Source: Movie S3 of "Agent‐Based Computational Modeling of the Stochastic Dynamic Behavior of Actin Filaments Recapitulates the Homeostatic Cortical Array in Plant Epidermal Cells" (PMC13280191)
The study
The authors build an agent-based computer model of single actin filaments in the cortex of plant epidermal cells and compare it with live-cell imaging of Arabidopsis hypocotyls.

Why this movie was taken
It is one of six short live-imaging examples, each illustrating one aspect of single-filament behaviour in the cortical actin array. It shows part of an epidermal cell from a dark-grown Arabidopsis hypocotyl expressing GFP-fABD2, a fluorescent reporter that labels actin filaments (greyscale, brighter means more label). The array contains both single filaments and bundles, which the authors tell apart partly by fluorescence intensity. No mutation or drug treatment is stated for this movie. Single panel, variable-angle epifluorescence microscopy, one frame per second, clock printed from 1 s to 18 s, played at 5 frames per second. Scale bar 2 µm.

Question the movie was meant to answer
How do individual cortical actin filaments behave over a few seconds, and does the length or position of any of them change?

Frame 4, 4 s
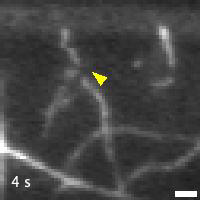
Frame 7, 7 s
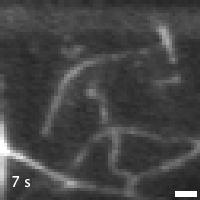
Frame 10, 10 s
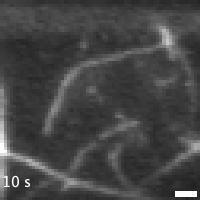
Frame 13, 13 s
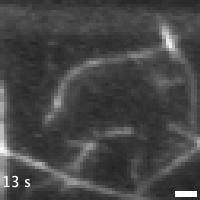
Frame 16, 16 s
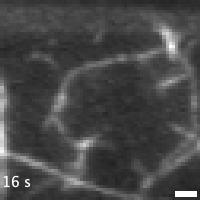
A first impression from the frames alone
A stationary actin spot lies beside the place where the new filament later kinks and thins. Seen: a faint GFP-fABD2 spot stays almost fixed from about 2 to 9 s, before and after the new filament's leading part passes within about 0.5 µm of it. The filament dips or thickens close to this place at 15-16 s, kinks there at 17 s and has a partial gap there at 18 s. Inference: the spot may be a membrane-attached or organelle-attached actin site that holds the filament locally, so bending and weakening concentrate there. The notes describe the kink and gap but not the earlier spot. The authors' 5 s arrowhead also points close to this spot, so it could have been read as the growing tip, which would inflate the tip speed from 4 to 5 s.

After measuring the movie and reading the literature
Brief actin spot does not explain filament's kink
In one recorded event, a small, nearly motionless actin spot sits beneath the path of a new filament for about nine seconds, but the filament passes about 1 µm from it, the spot has faded below detection before the filament moves closer, and the later thin gap lies about 1 µm away, so the film does not show that the spot held or weakened the filament.

What cannot be tested comes first: this is one spot, one filament and one kink, with no marker. Whether kinks and breaks favour fixed spots needs many filaments. Whether this spot survives unseen at 12-18 s is also untestable, because the filament's light covers its site.

The first reader proposed that a fixed actin spot lies beside the place where a new filament later kinks and thins, perhaps holding it. The spot is real. It appears at 2 s, barely moves and dims; at 11 s it is below detection, by a control in which injected spots of amplitude 15 or more were recovered. Movie S6, the paper's severing example, proved to be the same recording mirrored and rotated (Figure 1C and 1F). It shows the spot at 5 s, where the S3 arrowhead hides it. S6 therefore confirms the spot but is not a repeat.

The association is weaker than stated. At 7-11 s the filament passes 1.0-1.2 µm away, not within 0.5 µm, without visible deflection. It moves nearer from 12 s, once the spot is undetectable, and a long segment moves. The gap at 18 s is about 0.97 µm away, up to 1.2 µm if late drift is applied. Extra light at 14-18 s lies mostly right of the spot, toward a neighbouring rod.

Evidence against my reading: the kink itself is about 0.5 µm away, the nearest the filament comes, and only about 3% of the filament's length lies within 0.6 µm. The gap's distance is less remarkable, at about 11% within 1 µm. Brightness at the site rises slightly at 17-18 s. As the spot was picked after the event, these are not significance levels.

Tip mistracking at 5 s is unlikely but not excluded: arrowheads at 3 and 4 s have a similar offset, and the published circle is centred about 1.8 µm from the spot.

By eye, 0 of 4 independent live movies shows a fixed spot preceding a kink or break.

The source shows the spot in Figure 1 but, in the passages read, does not discuss it. Bend-promoted severing is already in its model and in the literature, and fixed membrane-linked formin sites are known. No opened paper links puncta to kinks.

Conclusion: a real, short-lived spot and a real kink about 0.5 µm from where it had been. The claimed close pass is wrong, the gap is about 1 µm off, and a tether is untested. Coincidence is my best reading (about 70%). 'Not real' here refers to the claimed link, not to the spot.

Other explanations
1. Local tether too dim to see or returning later (about 13%). FOR: fixed position for about 8-9 s; kink about 0.5 µm away; filament moves toward that position at 12-17 s. AGAINST: undetectable at 11 s; the ridge also moves down at x 112-132, so the shift is not local; the gap is about 1 µm away.
2. A faint second filament from the short rod at (160, 82) meets the filament near x 140-144 and makes the hook or thickening (about 12%). FOR: one-sided light there from 14 s and haze toward the rod. AGAINST: the haze is not a resolved line.
3. Spot mistaken for the growing tip at 5 s, inflating speed (about 5%; a separate claim). FOR: arrowhead apex next to the spot; figure circle's edge reaches near it. AGAINST: arrowheads at 3 and 4 s have a similar offset; circle centre is about 1.8 µm from the spot. The true 5 s tip is near noise, so this is not fully excluded.
4. Compression or display artefact: rejected for the spot (present in two separately exported movies), but compression limits fine shape.

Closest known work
Nearest: PMC13280191 (source, opened): severing rate rises with bend angle; myosin XI buckles filaments. Same: bend then break. Differs: no spots.
PMC10111394 (opened passages, review): cofilin severs bent regions more efficiently. Differs: no punctum.
PMC3545444 (opened passages): in vitro, myofilaments on membrane-bound actin deform filaments before breaking them. Differs: reconstituted, moving motors.
PMC3817587 (opened passages, review): plant formin AtFH1 anchors cortical actin across the membrane with restricted mobility. Same: fixed cortical sites are plausible. Differs: no kink or severing link.
PMC6126924 (opened passages): AtFH2 puncta at plasmodesmata proposed to tether actin. Differs: cell borders; stabilises.
PMC5100027 (not opened; title and opening): ER-plasma membrane contact sites, a possible identity only.
Xu 2024 and Cai 2014 were not read; a check did not return Xu 2024.
Left as new: nothing established; only an untested spot-kink proximity in one event.

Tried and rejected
Spot fits from 12 s hit their boundary and pick up the filament, so they are not used. A translation-and-scale registration of S6 failed (r about 0.45); adding rotation solved it. Raw band intensity below the filament rises again at 12-18 s near x 136-140, which would favour a persisting spot; above/below asymmetry puts the most consistent excess at x 140-144, but at x 136 it is also 19.6 and 18.0 at 13 and 15 s against -1.5 to 1.1 at 14 and 16-18 s. Hand-picked puncta gave chances of 7% (<0.5 µm), 11% (<0.6) and 25% (<1.0); automatic detection gave 0, 3.4 and 11.6%, so the hand-picked figures were too generous to coincidence. The 5 s arrowhead split the automatic track of the spot in two. Rod and bundle drift disagree before 8 s and the spot did not follow the rod, so the drift-corrected gap distance (1.2 µm) is an upper value. The 5 s tip signal is near noise (6-10 units); no tip speed is claimed.

